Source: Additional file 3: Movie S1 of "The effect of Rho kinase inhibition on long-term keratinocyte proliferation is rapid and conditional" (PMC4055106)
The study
The authors culture primary keratinocytes on irradiated J2-3T3 fibroblast feeder cells, with or without inhibitors of Rho kinase (ROCK), and measure growth, lifespan and gene expression.

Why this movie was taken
To look at the short-term behaviour of cells meeting the ROCK inhibitor Y-27632 for the first time. Human foreskin keratinocytes (early passage; passage 6 according to the related figure) were plated with feeders in six-well dishes. Left panel: no inhibitor (-Y-27632). Right panel: 10 µM Y-27632 (+Y-27632). Phase contrast in an Incucyte incubator microscope; no fluorescent markers. Keratinocytes and feeders are not labelled separately in the frames. The printed clock runs from day 0, 0:00 to day 3, 23:50; clock zero is 13 h after plating and inhibitor addition. The caption mentions a six-day culture, but the movie covers about four days. Frames are roughly 20 min apart (calculated from the clock and frame count). Scale bar 300 µm.

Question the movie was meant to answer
How do the growth, colony behaviour and appearance of keratinocytes compare with and without Y-27632 during the first days of exposure?

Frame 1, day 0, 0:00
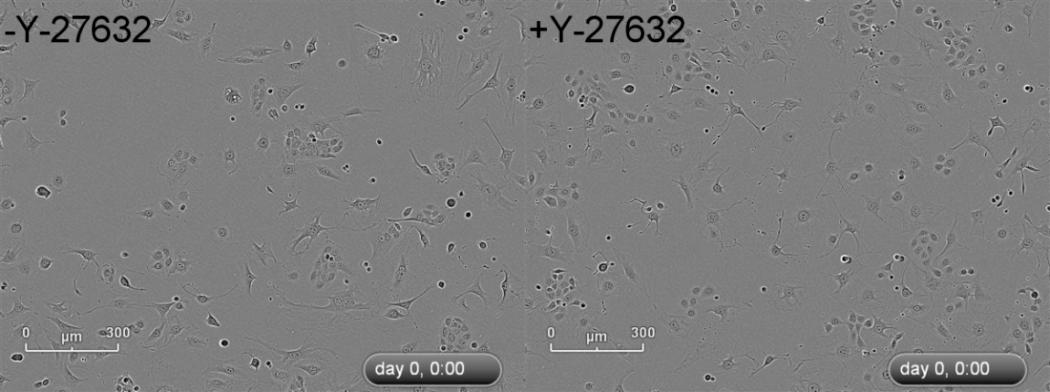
Human foreskin keratinocytes are settling among irradiated J2-3T3 fibroblasts, which can no longer divide but supply matrix and growth factors. Keratinocytes normally attach, join through cadherin junctions and grow as compact epithelial colonies, pushing feeders aside as they expand. ROCK, activated by RhoA, raises myosin II activity, which tensions the cortex, tightens cell contacts and retracts the trailing edge of migrating cells. Y-27632 blocks that kinase, so the experiment asks how colonies assemble, move and grow when contractility is lowered. In other work on foreskin keratinocytes, Y-27632 helps replated cells stay attached (about 20% are lost in the first day without it) and speeds the cell cycle, partly through targets besides ROCK (PMC10508688); with feeders, it also lowers differentiation (PMC4340869).

This is not an untreated baseline, since the drug has already acted for 13 h. In both cultures, small rounded-polygonal cells, probably keratinocytes, sit in groups of a few to about a dozen, while larger stellate or spindle cells with long processes are probably feeders. Much of the dish is still bare, and small, dense round cells are probably dead or poorly attached. The treated field holds more small cells, and many of its groups are loose, with gaps between neighbours, as in the close-up. Weaker cortical tension or better attachment could explain this, but so could uneven seeding; one frame cannot separate them.

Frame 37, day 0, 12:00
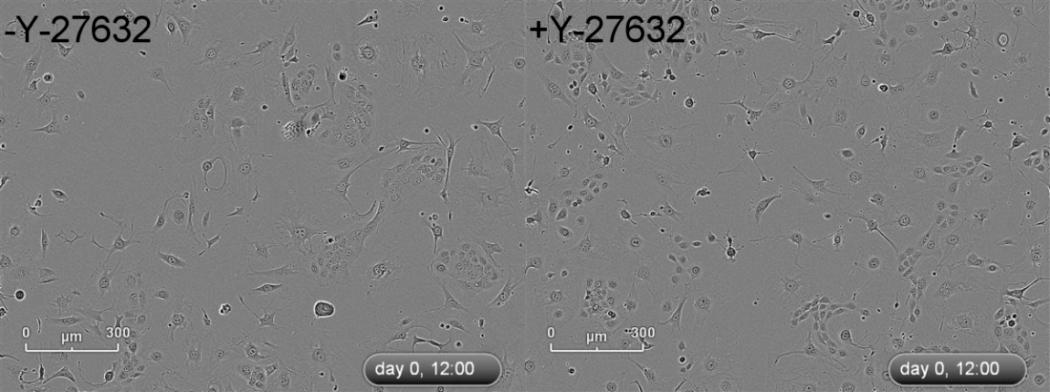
Untreated keratinocytes are moving and assembling as cohesive sheets. The colony in the close-up travels roughly 200 µm without losing its members, quickly over the first four to six hours and then more slowly. It stretches into a column on the way and rounds into a compact disc by 12:00. Just above it, two neighbouring groups meet by 2:00 and merge, and spindle-shaped cells, probably feeders, come to lie along the joined colony's edge. This is what cadherin junctions coupled to tensed actomyosin would produce: traction from many cells is shared, and cortical tension pulls the group compact again.

With Y-27632, keratinocytes still move and keep neighbours, but many groups stay open or string out. By 12:00 the lower groups are curved chains of separate, often elongated cells. This persistence strengthens the case for reduced cohesion over uneven seeding alone, probably through low myosin activity, though junctions and force are not visible. Neither field yet shows a clear growth advantage.

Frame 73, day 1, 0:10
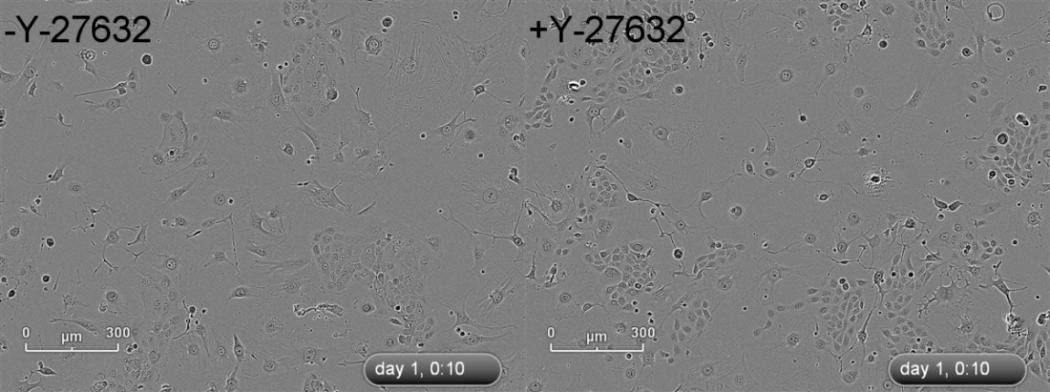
Keratinocytes in Y-27632 are now building up into patches, and this is the first sign of a growth difference. Small polygonal cells become clearly more numerous. In the close-up, an open chain shortens and breaks up from about 14:00 to 18:10, while the neighbouring groups fill in to form a broad patch by day 1, 0:10. Small, rounded, often paired cells appear among them from about 18:10. Some are probably dividing, though others could be dying. Part of the gain is immigration, since another patch enters from the field's edge by 22:10.

This filling-in revises the earlier reading: the chains were partly transient, so lowered ROCK activity loosens groups without preventing keratinocytes from gathering. Visible gaps remain between many of them, consistent with weak cortical tension.

Without inhibitor, the compact disc and the neighbouring group join by 16:10 into one broader, flatter colony. Its expansion reflects merging and spreading at least as much as new cells. Higher starting density could still contribute to the treated culture's lead.

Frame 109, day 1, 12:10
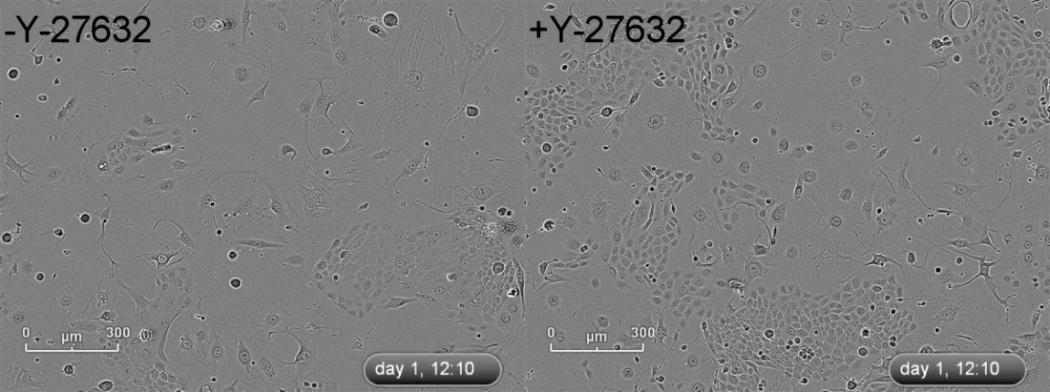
Keratinocytes in Y-27632 are now closing into a true epithelium. The scattered lower groups join into a continuous sheet by about 8:10, and by 12:10 it is a broad pavement of small polygonal cells, with most stellate feeders outside it. The upper groups also enlarge, though some margins still string out. Cell number looks clearly higher, probably through division plus gathering and immigration; many rounded cells could be mitotic, but some may be dying. The closed sheet corrects my reading of the gaps: they partly reflected low density, so reduced ROCK activity does not prevent close packing.

Untreated keratinocytes mainly spread and rearrange. In the close-up, several cells at one end round up around 4:10, then that lobe opens into a smooth arc of small cells around flat, faintly outlined ones. Such a pattern fits a proliferative rim around larger, possibly differentiating cells, as known in keratinocyte colonies, but spreading alone could produce it. The opposite end becomes crowded, with bright, rounded cells by 12:10, possibly dying or piled up.

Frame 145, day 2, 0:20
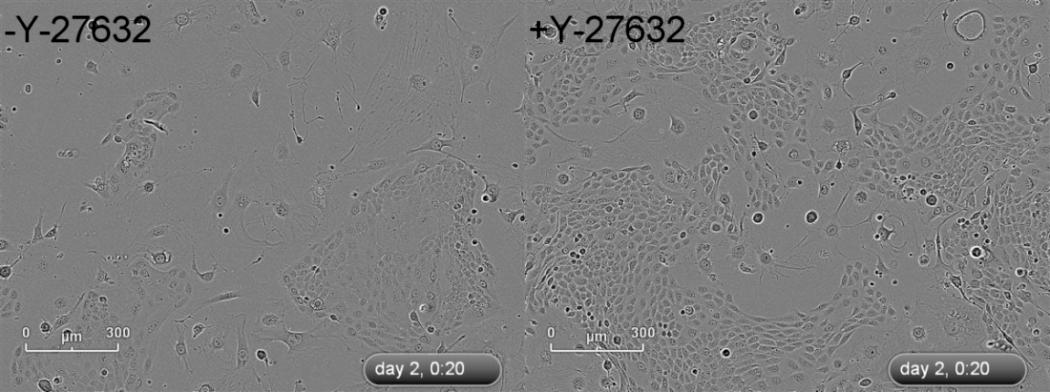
Keratinocytes in Y-27632 now form expanding sheets that move as units. The lower sheet joins the neighbouring groups by about 16:20, then its packed mass advances through the close-up to the field's edge by day 2, 0:20, leaving a thinner arm around a concave bay where cells align along the margin. A second large colony invades from the opposite side, and feeders become confined to the remaining gaps. Small rounded, often paired cells persist inside these sheets, so division probably contributes, though immigration still inflates the gain. Evidently, reduced ROCK activity leaves enough adhesion and traction, perhaps Rac-driven protrusion, for collective advance.

The untreated main colony grows modestly, becoming a taller dome with smaller cells around flat, faint ones; that pattern's persistence strengthens the rim-and-interior reading. Its crowded end loses the bright material by 14:20, suggesting shedding of loose or dying cells rather than stable stratification, and later draws inward, leaving bare dish. Another flat colony spreads in the lower corner, so growth is slower, not absent.

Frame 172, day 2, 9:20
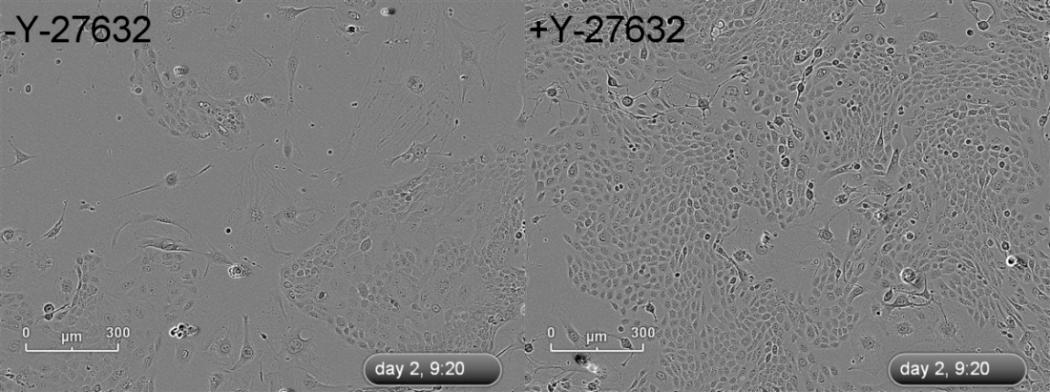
Keratinocytes in Y-27632 are streaming into the remaining openings and joining their sheets across them. The cleft between the upper and lower groups keeps only about a third of its bare area by 6:20 and is a thin seam, occupied by a line of spindly, probably feeder, cells, by about 8:20. In the close-up, neighbouring lobes separated by spindly, probably feeder, cells at 3:20 form continuous pavement by 6:20, with those cells displaced toward the remaining seam. The lower mass curves into a swirling stream around 3:20, then advances into the bay, cutting its bare area to about a third, while bare dish opens behind it from 6:20. Migration therefore redistributes cells as well as covering ground, so local cover is an imperfect measure of growth. Adhesion evidently survives ROCK inhibition well enough to transmit coordinated movement. Many small rounded cells, some paired, suggest continuing division, although some may be dying.

Untreated keratinocytes remain in separate islands. The small upper colony uncurls and moves as an elongated group, while the main dome broadens toward the field's edge, covering the bare strip left by its earlier retraction. That retraction was thus temporary. Its larger, flatter interior cells remain inside a smaller-celled rim, consistent with differentiation but not proof of it.

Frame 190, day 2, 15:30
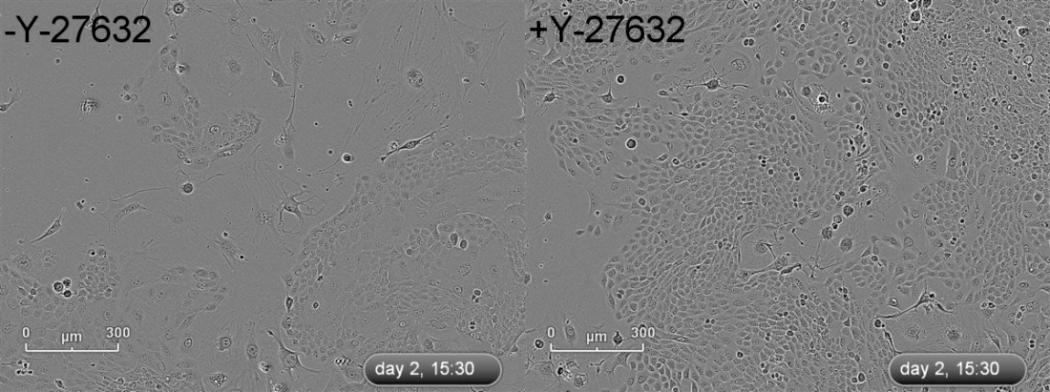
Keratinocytes in Y-27632 are now packing more densely while still flowing as sheets. In the close-up, arcs of aligned, elongated cells give way from about 12:20 to a crowd of much smaller polygonal cells in the upper colony. Numerous small rounded cells, often paired, suggest continuing division, but compression and inflow from the field's edge could also shrink the area per cell, and some rounded cells may be dying.

The lower mass keeps pulling away from the bare dish behind it, roughly doubling that bare area by 14:30, and its margin becomes notched; a gap also opens beside the upper colony from about 12:20. Coordinated migration thus reopens space as well as closing it. A long, flat cell, probably a feeder, ends up surrounded by keratinocytes by 14:30, so feeders can be trapped as well as displaced.

Untreated keratinocytes change modestly. The small upper colony's crowded tail flattens and spreads, and the main dome's upper margin advances slightly, while the islands stay separate.

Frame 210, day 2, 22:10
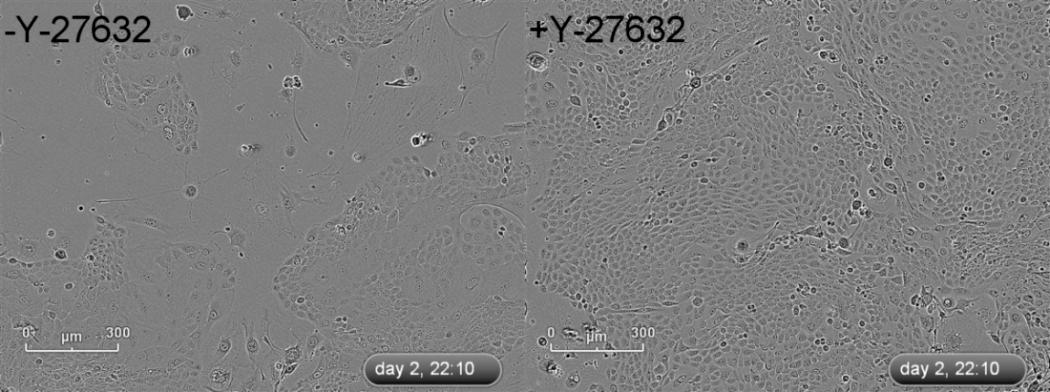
Keratinocytes in Y-27632 now reverse their retreat and close into a nearly continuous epithelium. The lower mass turns back and advances roughly 200 µm into the bare bay, while the upper colony flows down over the gap in the close-up, sealing most of it by 21:10. The crowd of tiny cells does not stay put: the finely packed zone shifts roughly 600 µm down through the upper colony toward the seam, while the cells themselves flow only about 100 to 200 µm, and larger, clearer polygons are left behind it. A packed zone that outruns its cells fits compression passed from neighbour to neighbour, so much of the dense packing I described last time was probably reversible squeezing, not new cells; loss of cells could contribute. Spindly cells, probably feeders, are squeezed into narrow seams between streams; bright, rounded material lifts up there at 19:50 and is largely gone by 21:10, suggesting detachment. Small paired cells persist, so division probably continues.

Untreated keratinocytes remain in islands. The small upper colony contracts, then elongates in a new direction, and another colony enters from above. The main dome barely advances; bright cells gather along its upper rim, while a smooth arc encloses large, flat interior cells, possibly a tensed or overlapping edge.

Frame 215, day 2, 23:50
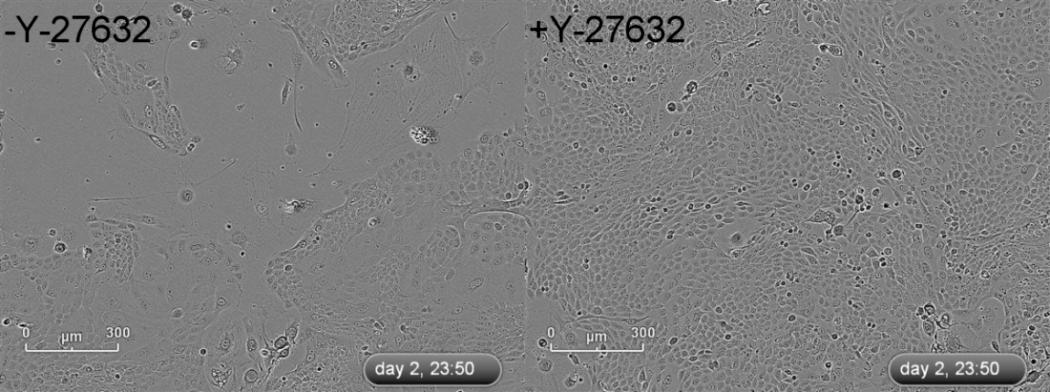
Keratinocytes in Y-27632 keep flowing past one another within an almost closed layer, so lowered ROCK activity still permits rearrangement at high density. The upper sheet shifts about 35 µm down toward the remaining seam, where elongated cells stay bundled. Beside the small gap, a rounded cell, probably a feeder, keeps one long arm stretched toward neighbouring rounded cells through 23:50, so it is still anchored although keratinocytes crowd around it. Many small rounded cells change place between successive times; some are probably brief mitoses, others loose cells. Total cover hardly changes.

Untreated keratinocytes also rearrange more than they expand: the small upper colony narrows into a strand, and much of the bright material leaves the main dome's rim, again favouring shedding. Above that rim, a stellate feeder-like cell shrinks after 23:10 into a granular, bubbly body by 23:50, consistent with blebbing death. Another stellate cell becomes distinct along the dome's smooth arc, so feeder contact may help shape an edge I had attributed to tension or overlap.

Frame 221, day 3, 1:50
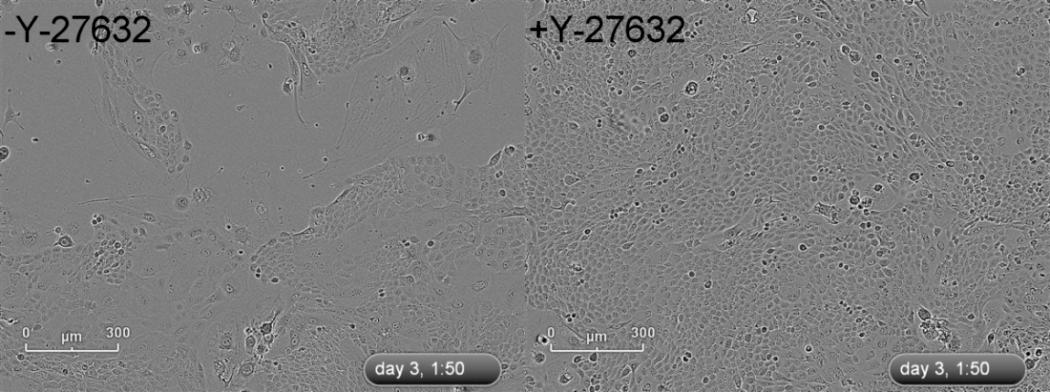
Keratinocytes in Y-27632 are squeezing out the last openings in the layer. In the close-up, the small smooth-edged bay shrinks as cells crowd its rim, while the nearby bundle of elongated cells narrows and, from about 1:10, forms a sharp bright ridge. Opposing sheets are probably compressing the cells trapped between them, perhaps lifting some. The long arm of the rounded, probably feeder, cell beside the small gap is still stretched at 0:10 but gone by 0:30, fitting retraction or breakage. A cluster of large rounded cells, probably feeders, becomes granular and ragged from about 0:50, suggesting damage or death. Small rounded cells remain scattered, but division cannot be separated from loose or dying cells.

Untreated keratinocytes again shift position more than they multiply. The granular dying body above the main dome is gone by 0:10, so it detached quickly. The dome's flank moves tens of micrometres toward the neighbouring colony, narrowing the cleft, while its opposite shoulder draws back. The smooth arc fades by about 1:10 as the stellate cell beside it thins to a strand, strengthening feeder contact as its cause over a persistent tensed edge.

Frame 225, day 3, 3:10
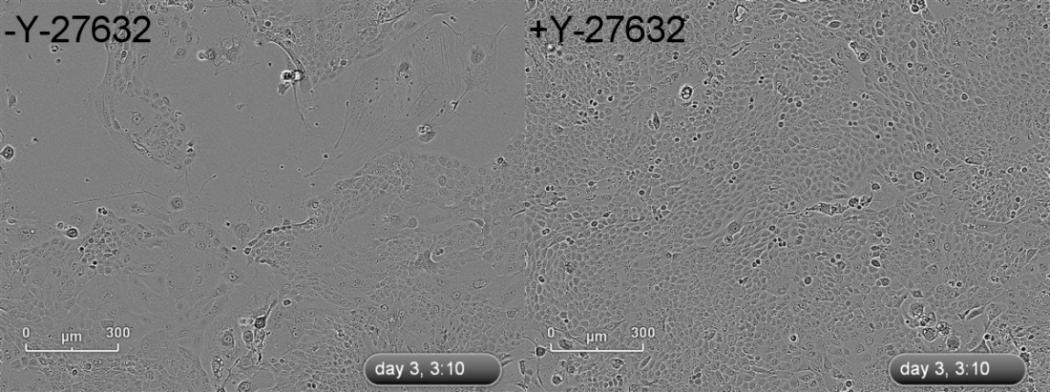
Keratinocytes in Y-27632 are relaxing compression along part of their seams rather than covering much new ground. In the close-up, the beaded ridge bordering a crowded group thins to a faint line by 3:10 while many small dark cells there disappear from about 2:30. Spreading probably contributes, although finished mitoses or detachment could also remove rounded cells. Beside the remaining bay, by contrast, a stellate cell, probably a trapped feeder, condenses into a bright strip. The large granular cells remain attached and become rounder and better outlined, weakening my reading of imminent death. A nearby dark, compact cell elongates into a broad spindle, showing that some compact cells here can re-spread.

Untreated islands remain separate. The small upper colony rounds into a teardrop. At the colony above, two bright bodies appear over an elongated, probably feeder, cell at 3:10 only; its long tail stays in place on either side of them, so they are probably floating debris and the cell keeps its grip on the bare dish. A stellate cell becomes distinct inside the main dome from 2:30, possibly a trapped feeder.

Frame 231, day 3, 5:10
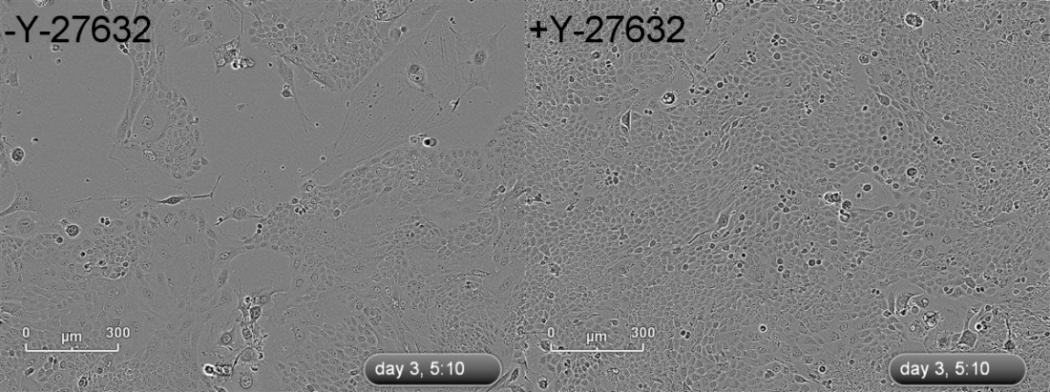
Keratinocytes in Y-27632 keep dividing and flowing in a layer with almost no free space. In the close-up, the sheet carries a spindle-shaped, probably feeder, cell roughly 60 µm toward the field's edge, about twice as far as the nearby large vacuolated cell. Beside the spindle cell, one dark oval cell at 4:50 is replaced by a close pair at 5:10, which fits cytokinesis. Most small rounded cells turn over this quickly, so more of them are probably mitotic than I had allowed, though the tight clusters remain ambiguous. At the last bay, the trapped, probably feeder, strip collapses into bright round bodies between 4:50 and 5:10, beside a large flat cell.

Untreated keratinocytes rearrange their margins. The main dome's beaded shoulder relaxes into flatter cells while a smooth bare opening widens behind it from 4:10. A rounded cell above the neighbouring colony re-spreads into a spindle by 4:30, so rounding is not always death. The dome's internal stellate cell fades by 3:50, making trapping less certain.

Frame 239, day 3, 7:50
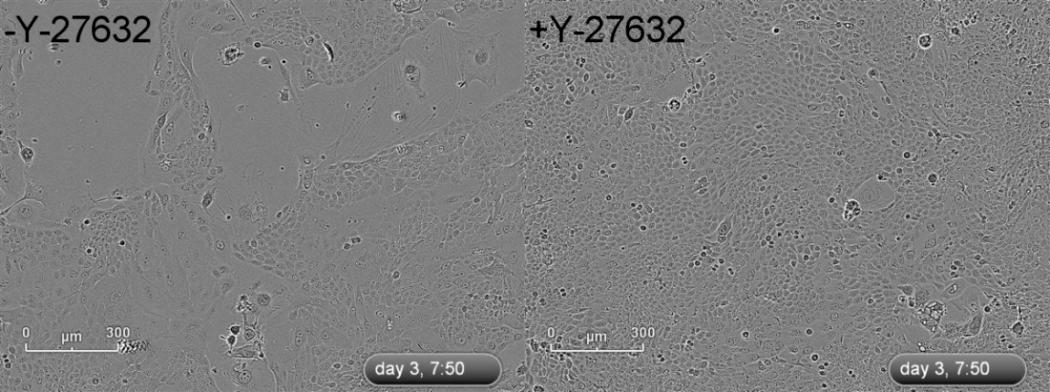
Keratinocytes in Y-27632 keep dividing and jostling inside a closed layer while remnants of a trapped cell are packed together. In the close-up, the bright bodies from the collapsed strand draw into one granular cluster by 6:30 that stays attached, so debris can persist at high density. The large flat cell beside it gains a sharp, smooth outline, so much of my last "bay" was probably occupied by this thinly spread cell, perhaps a feeder. Small dark pairs appear and vanish between successive times, supporting brief mitoses; one larger round cell stays rounded for all 160 min, so it is more likely loose or dying.

Untreated keratinocytes bring their islands closer. The small upper colony elongates toward the colony below and almost reaches it by 7:50, while the smooth opening behind the main dome's shoulder largely closes after 6:30, probably by spreading. A long spindle cell between colonies, probably a feeder, shortens and shifts roughly 100 µm toward the dome, consistent with contractile retraction of its long processes.

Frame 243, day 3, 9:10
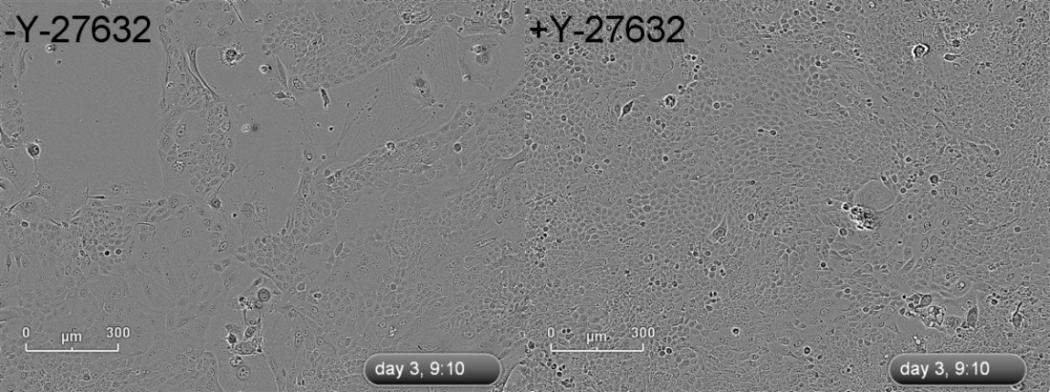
Keratinocytes in Y-27632 now hold a closed layer that mainly renews and clears itself: cover is unchanged, while trapped remnants come loose. In the close-up, the granular cluster beside the flat cell opens from a compact, lobed mass at 8:10 into a larger, looser one by 8:50. Its blurred edges suggest it is only tethered, so my reading of stable attachment was too strong. A bulb-shaped cell with a long tail, probably a feeder, loses its tail by 8:30 and is gone by 8:50. Small dark cells, some paired, gather beside the flat cell from 8:10 and keep changing arrangement, consistent with brief mitoses. The larger round cell next to them stays rounded throughout, so it is more likely loose or dying.

Untreated islands still leave bare dish between them. The small upper colony broadens, with a long spindle cell, probably a feeder, drawn out along its upper side. Rounded cells appear along the main dome's upper rim by 8:30, possibly mitoses in a proliferative edge, and a rounded cell in the neighbouring bare channel disappears after 8:50, probably by detaching.

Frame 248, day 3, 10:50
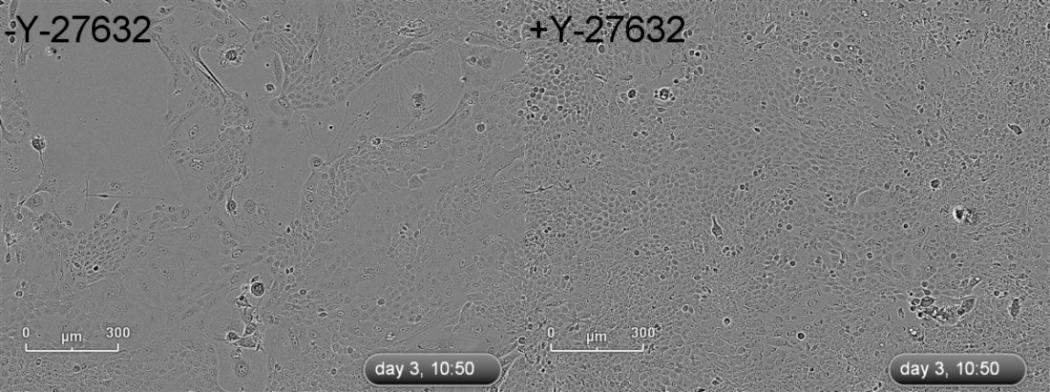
Keratinocytes in Y-27632 finish clearing the trapped remnant without opening the layer. In the close-up, the granular cluster is gone by 9:30, leaving continuous polygonal cells where it lay, so it was indeed only tethered. Blurred bright bodies that appear elsewhere for a single time point, at 9:30 and 10:50, are probably floating debris, possibly from the same cluster. The large flat cell loses most of its lower outline from 10:30, probably because neighbours press against or overlap it, though it may simply thin or retract. Small dark pairs still come and go, consistent with mitosis, whereas the larger round cell stays rounded throughout, too long for a normal division. Near the upper seam, a spindle cell, possibly a feeder, rounds up between 10:30 and 10:50.

Untreated islands remain separated by bare dish. Rounded cells along the main dome's rim become fewer, through division, re-spreading or shedding, without clear advance. The lower-left colony draws its crowded cells into a tighter, sharper-edged cluster, consistent with retained contractility.

